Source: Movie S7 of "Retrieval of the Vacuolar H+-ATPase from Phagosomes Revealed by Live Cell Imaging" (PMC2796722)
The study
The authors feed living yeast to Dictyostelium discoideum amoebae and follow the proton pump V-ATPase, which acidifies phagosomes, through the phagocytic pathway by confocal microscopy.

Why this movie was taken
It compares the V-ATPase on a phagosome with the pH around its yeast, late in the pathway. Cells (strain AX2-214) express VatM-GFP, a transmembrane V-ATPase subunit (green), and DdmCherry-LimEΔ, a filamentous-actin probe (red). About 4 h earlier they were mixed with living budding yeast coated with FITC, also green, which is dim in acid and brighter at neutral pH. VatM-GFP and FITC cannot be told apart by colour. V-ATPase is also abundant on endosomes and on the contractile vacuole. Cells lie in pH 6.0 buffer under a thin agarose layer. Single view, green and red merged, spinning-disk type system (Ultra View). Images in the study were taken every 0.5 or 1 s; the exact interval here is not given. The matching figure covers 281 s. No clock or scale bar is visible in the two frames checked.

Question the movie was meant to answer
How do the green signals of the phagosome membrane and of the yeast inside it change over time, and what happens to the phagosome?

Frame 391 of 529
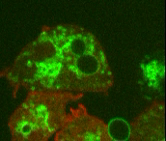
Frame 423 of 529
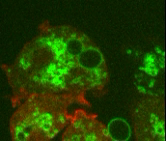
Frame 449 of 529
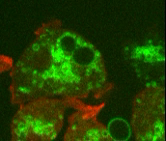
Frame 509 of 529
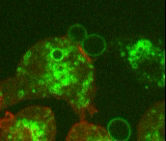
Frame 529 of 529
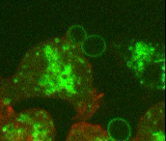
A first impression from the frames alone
A V-ATPase-rich envelope is stretched over both yeast bodies shortly before expulsion. Seen: at 449 bright VatM-GFP membrane lines the outer side of the smaller body. At 453 a smooth, straight bright membrane runs beneath the cortex over both bodies and bridges the notch between them. By 468 it is mostly gone and the smaller body is outside. Known: the standard scheme has the pump retrieved and the lumen neutralised before exocytosis. Inference: either this compartment still carried pump close to release, or pump-rich contractile vacuole or endosomal membrane flattened onto it at the exit site. The second option would be an unexpected partner in phagosome exocytosis. A time break around 451-452 hides how the envelope formed, and FITC shares the channel.

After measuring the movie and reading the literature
Pump-rich membrane caps a yeast before expulsion
In one filmed expulsion, a smooth membrane carrying acid-pump label briefly lay between a yeast pair and the amoeba's surface just before the yeast came out, but one view and one colour cannot show which membrane it was.

The membrane cannot be identified from this movie. The tests that would do so (contractile-vacuole marker, separate dye colour, z-stacks) cannot be run on the file, and the moment it formed falls in a time cut. What follows concerns one expulsion in one cell.

A Dictyostelium cell carries a mother-and-bud yeast pair. The paper uses it to show that the proton pump leaves the phagosome before expulsion. Its figure shows the pair at 238 s, described as free of vesicles, and outside at 281 s; by eye these match about frames 419-423 and 509. The event here lies between them.

Pump-labelled beads lie between phagosome and cell surface, and green on the line bridging the bodies rises from about 101 to 157 over frames 431-451. It had been 116-122 at 403-416, so the rise does not start from a clean baseline. After the cut at 451/452 a continuous smooth membrane is present: 168 at frame 452, variation 0.07 instead of 0.21. It coincides with the red cell edge within half a pixel. It is bright over the bridge and large body. Over the small body the outer arc falls across the cut, 151 to 117, so the claim that both bodies are covered by a bright envelope is only partly supported. It fades with a constant of 12 frames as the small body emerges at 460-466, leaving a neck collar; the large body comes out at 482-483.

Yeast dye alone does not explain it: the bare notch reads 43 and bare walls 76-79. Bleed-through was not detectable. A modest focus change is not excluded, because the free-yeast readout rose from 109 to 118 across the cut. None of 24 earlier frames showed such a bridge by eye.

The likeliest readings are flattened nearby vesicles, or residual pump passing to the plasma membrane as the paper describes for premature exocytosis. Against the second, the dye does not brighten, no vacuole splits off and the fade is much faster than the paper's. A contractile-vacuole sheet has no positive evidence; Fig. S4 argues against its fusion in premature exocytosis only.

None of five other movies opened shows this sheet. The two normal ones were sampled, and one has its own discontinuity, so absence is weak. One premature movie leaves a longer-lived surface patch.

What remains new is narrow: in this event, pump-labelled membrane lay against a phagosome about 30 frames after it looked depleted. Outer yeast-arc green falls from 101-114 to 76-79 on release and does not brighten, so nothing here contradicts the paper's pH conclusion. No matching report was found in the searches made.

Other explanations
1. Contractile-vacuole membrane at the exit site, about 20%. For: known to be pump-rich and surface-associated. Against: no bladder was identified there; in Fig. S4 dajumin-GFP did not enter phagosome or vacuole, though that was premature exocytosis and does not exclude a sheet lying alongside. No positive evidence.
2. Focus shift across the cut exposing a tangential membrane, about 12%. For: discontinuity, slight free-yeast rise, small-body arc falls as bridge rises. Against: green was already rising before the cut and fading continues for about 15 frames after it.
3. Yeast dye only, under 3%: bridges the notch at about twice bare-wall brightness.
4. Bleed-through, compression or repeated frames, under 1%.
5. Usual look of a phagosome near the cortex: not seen in 0 of 24 earlier frames viewed (56-292), judged by eye and not measured.

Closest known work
Nearest: PMC2796722 (source, opened). Same: pump label reaches the cell surface at the exit site when exocytosis is premature. Differs, and is what is left as new: one event the paper classes as normal, with a brief sheet after the phagosome looked depleted.
PMC5900056 (opened, passages): VatM lost from Cryptococcus phagosomes before exocytosis in Dictyostelium; imaged every 5 s; no cap in the passages read.
PMC7262877 (opened, passages): copine A affects exocytosis of contractile vacuoles and postlysosomes; no contact between them reported in the passages read.
PMC5450189 and PMC9344532: search openings only, not opened; no matching event there.

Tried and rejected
Rejected by measurement: dye only, bleed-through, repeated frames. Looked for and not found: a clear retraction front; a similar sheet in 24 earlier frames (by eye); a cap in S5 and S6 (sampled). Not run, and no calls remain for them: tracking of frames 1-399, matched event-by-event measurement in other movies, the length of the time cut.

